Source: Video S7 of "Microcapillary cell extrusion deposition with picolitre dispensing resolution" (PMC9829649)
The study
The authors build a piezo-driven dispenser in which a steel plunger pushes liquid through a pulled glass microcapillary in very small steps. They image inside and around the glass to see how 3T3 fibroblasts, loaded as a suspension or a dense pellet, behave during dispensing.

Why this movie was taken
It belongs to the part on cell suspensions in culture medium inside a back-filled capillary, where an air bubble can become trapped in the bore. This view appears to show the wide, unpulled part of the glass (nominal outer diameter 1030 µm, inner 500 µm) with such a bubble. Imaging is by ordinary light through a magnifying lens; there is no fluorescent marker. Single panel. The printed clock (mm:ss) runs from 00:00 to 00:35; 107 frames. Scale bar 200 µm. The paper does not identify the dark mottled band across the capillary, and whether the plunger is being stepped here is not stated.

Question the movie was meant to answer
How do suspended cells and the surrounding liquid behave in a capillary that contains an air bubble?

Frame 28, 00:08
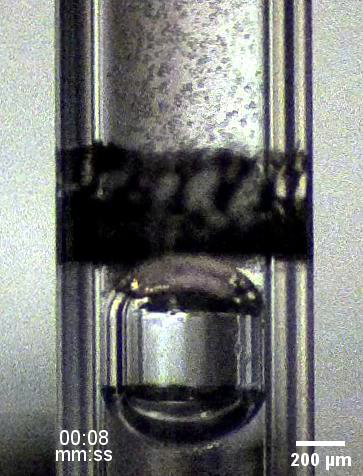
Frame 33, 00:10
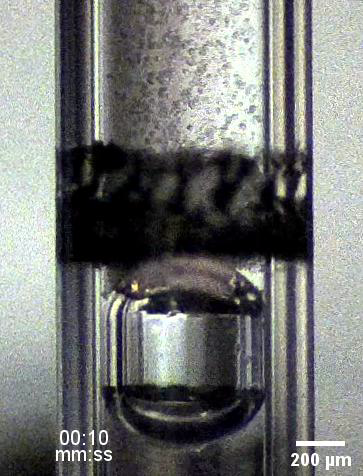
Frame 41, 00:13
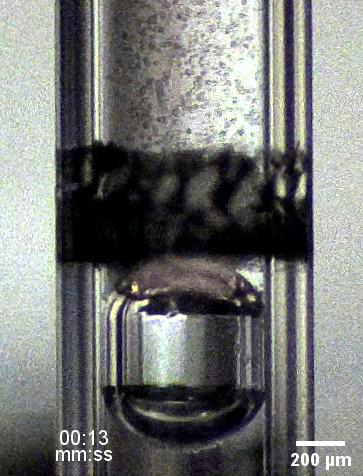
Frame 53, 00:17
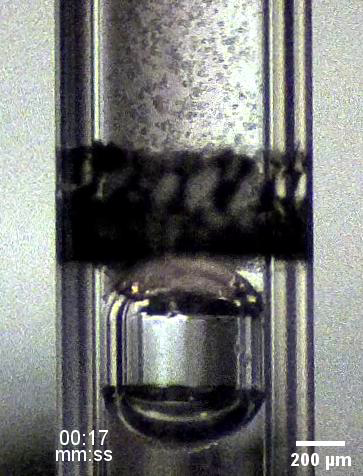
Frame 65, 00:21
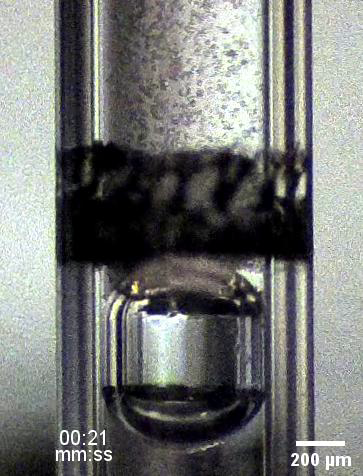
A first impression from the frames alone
The bubble stores about 3 nL and returns nearly all of it while the liquid column below stays still. The upper cap advances about 17 µm from 00:08, with the lower cap still to within about 0.3 µm. By 00:31 the upper cap is back within 2 µm of its start. At an estimated 3 kPa held for many seconds, the lower column gives no visible flow. The notes name a narrow tip as the cause. Other candidates are a meniscus pinned at the tip, a plug of cells in the neck, or pinning of the lower cap's own contact line. A pinned meniscus of water-like liquid could hold about 3 kPa by surface tension at a radius of a few tens of µm (2γ/R). It would then act as an all-or-none threshold rather than a slow resistance, so cells could be ejected in bursts and not in doses. The cap movements are seen; the pressure and the cause of blockage are inferred.

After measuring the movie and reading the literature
Trapped bubble squeezes and rebounds as dose is lost
In one filmed push lasting about 20 seconds, a trapped air bubble was squeezed by about 3 nanolitres from its upstream side and sprang back, and cells above it moved with its upper surface without detectable flow past it, so most of the intended dose probably never went beyond the bubble.

Untested first: this clip shows neither plunger nor tip, and the step timing is not printed, so where the missing liquid went is inferred, from one push on one bubble.

The asymmetry itself is real. The upper cap moves from 8.30 s, advances about 16 µm, and after 28.51 s returns to within about 1 µm. The lower cap moves by less than 1 µm, about the drift of static objects, though an imposed 1 µm shift is recovered. With a 500 µm bore this is about 3 nL, or about 2.7 kPa by the gas law.

Fig. 3e labels the clip '10k steps'. The 20.2 s window fits 10,000 steps at 500 per second, a nominal 36 nL at the paper's calibration. The bubble held at most a tenth. The paper says medium passed around it. The suspended cells say otherwise: beyond settling, they follow the cap and show no further drift on the plateau, on average 0.2 ± 6.5 µm over 12 patches, where the nominal flow would give about 111 µm. None of the 12 patches reaches half of that, and injected test flows down to a tenth of nominal are recovered in the whole-field track. Patches scatter by tens of µm, so a bypass up to about 13% remains possible. At release the cells move up, so stored liquid returns upstream, past the plunger, whose clearance the Methods mention, or by plunger slip.

Below, the liquid must share the bubble's pressure, since the cap can support only about 0.5 kPa. Video S6, the same bubble, shows 6 of 6 upper-cap jumps with no matching lower-cap movement, cell clusters in the neck, and 10 of 10 tip pulses falling from about 90 to about 10 pL. The exit carries a large wetting drop, so a pinned tip meniscus is unlikely. A neck increasingly packed with cells is the best explanation here. It does not generalise: in Fig. 4, another tip advances in bursts of 25 and 100 nL, so release in bursts, as the reader feared, does occur in this dispenser.

Against a simple leak: rise and fall constants differ (2.25 and 0.81 s), the cap sags during the push, and cells overshoot it on release. The S6 drop narrows in 3 of 3 windows, presumably by evaporation, which could mask slight inflow.

So the observation is confirmed; the interpretation is partly supported (storage and obstruction yes, pinned meniscus unlikely, upstream loss missed). Compliance of trapped air is known. What is new is one measured case that conflicts with a sentence of the source paper.

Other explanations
1) Pinned meniscus at the tip (reader's candidate): about 5%. In S6 the exit is wetted by a hanging drop about 810 µm wide (about 350 Pa, my estimate) and liquid moves in 10 of 10 pulses. Not filmed in S7, so not excluded there.
2) Lower-cap contact line as the block: about 5%. A 250 µm radius cap supports about 0.5 kPa by capillarity and shows no shape change; pinning may still be why the bubble does not slide.
3) Medium flows round the bubble to the tip (paper): at full nominal rate about 3%; a minor bypass (<13%) is not excluded, nor is a thin stream without tracked cells. S6 drop width falls in 3 of 3 windows (-0.55, -0.46, -0.29 µm/s), presumably evaporation. Evaporation could hide a small inflow, so shrinkage alone does not disprove growth at another time.
4) Plunger drive shorter, slower, stalled or reversed: about 20%. The lost volume would then be less than nominal; the cap motion and lack of detected bypass stand.
5) Slow viscous tip without a cell plug: about 10%; clusters are seen in the neck but the resistance was not separated.
6) Tracking artefact or drift: <2%.

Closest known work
PMC9829649 (source, opened): compressibility, clearance, back pressure and clogging named; differs in not measuring this bubble and in stating bypass. Nearest outside: PMC7281095 (opened, passages): air in a syringe as compliance C = ΔV/ΔP with delayed exponential stopping; about 0.1 mL of air, flow through a chip. PMC7231304 (opened, passages): wall bubbles as hydraulic capacitors smoothing pump pulses; deliberate, open outlet. PMC10117222 (opening only, not opened): trapped air and pressure in a glaucoma valve. Left as new: one measured case, with suspended cells as tracers, in which bypass of a trapped bubble is not detected in a cell dispenser. Seven searches of PMC only.

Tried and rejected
Drift controls on band, scale bar and lower cap: no matching motion. A glint below the lower cap jumped up to 7 µm without following the cap and was discarded. Right and centre lanes differ on the plateau: 0.0 and -9.9 µm against cap -4.9, hence the 12-patch test; one patch (base 1.6 µm/s) is probably a poor track but was kept. My first error of ± 0.4 nL came from frame noise alone and was too small; replaced by patch scatter. Drop growth in S6 sought in three windows, not found. Bubble length S6 against S7 differs by about 12 µm, too coarse to measure gas loss. Flow in the lower column from cells was not attempted: tens of pL would move it <0.5 µm.

